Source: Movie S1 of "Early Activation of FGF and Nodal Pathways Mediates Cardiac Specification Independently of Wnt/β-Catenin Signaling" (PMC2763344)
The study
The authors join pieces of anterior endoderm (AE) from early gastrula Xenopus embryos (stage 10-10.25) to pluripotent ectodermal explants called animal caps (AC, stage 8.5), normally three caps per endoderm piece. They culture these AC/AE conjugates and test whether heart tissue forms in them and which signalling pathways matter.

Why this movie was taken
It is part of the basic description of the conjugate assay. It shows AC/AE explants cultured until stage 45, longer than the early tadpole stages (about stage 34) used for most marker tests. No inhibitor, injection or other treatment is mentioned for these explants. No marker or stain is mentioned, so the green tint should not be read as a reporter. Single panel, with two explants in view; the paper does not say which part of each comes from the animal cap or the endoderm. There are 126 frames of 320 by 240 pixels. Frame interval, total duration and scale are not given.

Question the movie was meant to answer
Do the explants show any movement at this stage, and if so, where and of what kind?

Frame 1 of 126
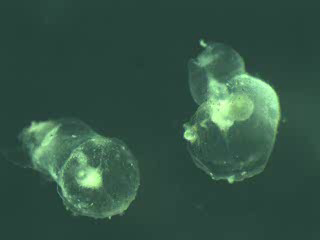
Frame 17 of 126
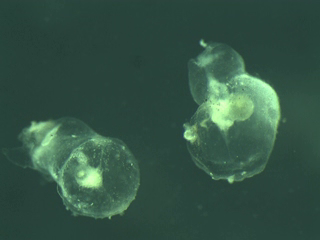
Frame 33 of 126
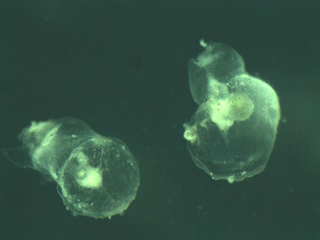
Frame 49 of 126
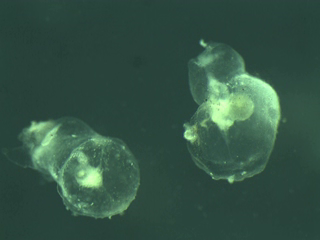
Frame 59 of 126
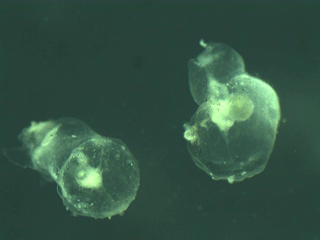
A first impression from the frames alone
Sustained, regular, local beating in the larger explant, consistent with heart muscle. The frame-by-frame notes record the block pulling toward the neck about once every 3.96 frames, about 32 times without a pause. Each stroke is about one hundredth of the sac's width. The core is tugged by about half as much while the wall beside it stays nearly still. Movement against the explant's own wall excludes dish drift. Steady rhythm without nerves or circulation is typical of cardiac pacemaker activity, whereas skeletal muscle twitches sporadically and gut muscle usually contracts slowly. Cardiac identity is inferred because no marker is present. The stroke is too small to judge from the contact sheets alone.

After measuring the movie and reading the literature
Lab-made frog heart tissue beats steadily
In a film of frog tissue made by joining embryonic skin precursor to endoderm, one small block moves rhythmically about every four frames without pause, which is the heart-like beating the film was published to show.

Animal caps joined to anterior endoderm are expected to make heart muscle, and this film asks whether such tissue works. What cannot be tested comes first: there is one film with two explants, no frame interval, no marker in these explants, and no film here of cap or endoderm alone.

In the larger explant the speckled block between core and neck moves up and back 32 times in 126 frames; 30 of 31 intervals are four frames and one is three. Against the explant's own wall the stroke is 0.7 to 0.9 px, about one hundredth of the sac's width. The rhythm is the same in each third, continues through the dish bumps, and far exceeds 2000 frame-shuffled controls. The background and the other explant lack this frequency, and the wall barely carries it. The observation therefore holds. The core follows at half to two thirds of the block's motion, depending on method.

The first reader missed two details. The core of the smaller explant has its own rhythm, one cycle per 2.6 frames, stable across both halves and not a harmonic of the first. Two rates in one dish argue against vibration and fit independent pacemakers, though that cause is inferred. Also, the block's outline is near its widest when displaced toward the neck and narrowest elsewhere in the cycle. 'Pulls toward the neck' is thus a displacement, not a demonstrated contraction. Rocking in depth could mimic the shape change.

The cardiac reading is well supported by evidence from other explants. Conjugates express several heart muscle genes, usually in one focus, while neither parent tissue does so alone. Skeletal and neural markers are absent. Smooth muscle actin is induced, so smooth muscle is not excluded by markers; only regularity argues against it, without a real time scale. A faster aliased beat remains possible.

The finding is not new. The paper cites this very movie for beating foci seen 'occasionally' at stage 45 and calls it rhythmic beating of induced cardiomyocytes. Closely similar films exist for activin-induced caps at stage 45, with motionless uninjected controls. What remains is measurement only.

The most novel reading left open is that block, core and disc move in sequence in this single explant. The disc evidence is weak, and passive tugging by one beating block is simpler. Faster calcium imaging followed by troponin staining of the same explant would decide it. I score it low: real, correctly read, and already the movie's stated purpose.

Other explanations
1. Drift, vibration or compression: about 0.01. Against: survives wall subtraction, tissue-confined, different rate in each explant. For: shared bumps after frame 58 are real, and a 0.47-0.48 line appears between the two explants' rims; neither is at the beat frequencies, and neither was counted.
2. Smooth or gut muscle: about 0.04. For: smooth muscle actin is induced in conjugates, so markers do not exclude it. Against: clockwork regularity; the real time scale that would decide is missing.
3. Skeletal twitching: about 0.01. Against: sustained rhythm; no MLC1 or N-tubulin, no MyoD or Myf5.
4. Cilia or fluid motion: about 0.01. Against: one block deforms at one fixed frequency.

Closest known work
PMC2763344 (opened): nearest, the same movie and same claim. Left over: only measurements (rate per frame, stroke, two different rates, shape change).
PMC5814753 (opened): activin-expressing Xenopus caps beat rhythmically at stage 45, with movies, numerical analysis and a myl2-GFP line; uninjected caps show no movement. Same phenomenon; different inducer, and essentially the whole explant beats rather than a local focus.
PMC4798847 (opened): GATA4 caps form beating tissue; transplants beat rhythmically. Different trigger and setting.
PMC3966229 (opened): review of beating hearts from caps; cites this conjugate assay for cardiac induction.
PMC6411699 and PMC4259525 (opened): related work, no match for beating.

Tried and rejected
- Whole-frame differencing: dominated by the roughly 9-frame pulse and bumps.
- A shared 0.127 fundamental: no tissue signal there, and the two lines map to different explants.
- First null for the left core (random frequencies) was uninformative, with implausible fits up to 0.999; replaced by the frame-shuffle test.
- Shuffle test also flags rims at 0.47 (left ring bottom 0.205 against null maximum 0.183). This is weak shared or relative vibration, so significance alone does not prove beating; size, location and stable frequency do the work.
- Left core measured against the right wall gives a weaker line (0.31 against 0.44), still at 0.381.
- Stroke asymmetry to exclude aliasing: ratios 1.06-1.36 in the block, too weak.
- Beat rate and comparison with tadpole heart rate: not usable without a time scale.
- Disc as second contracting chamber: not claimed.
- Search for sequential chambers returned nothing relevant; limited search.

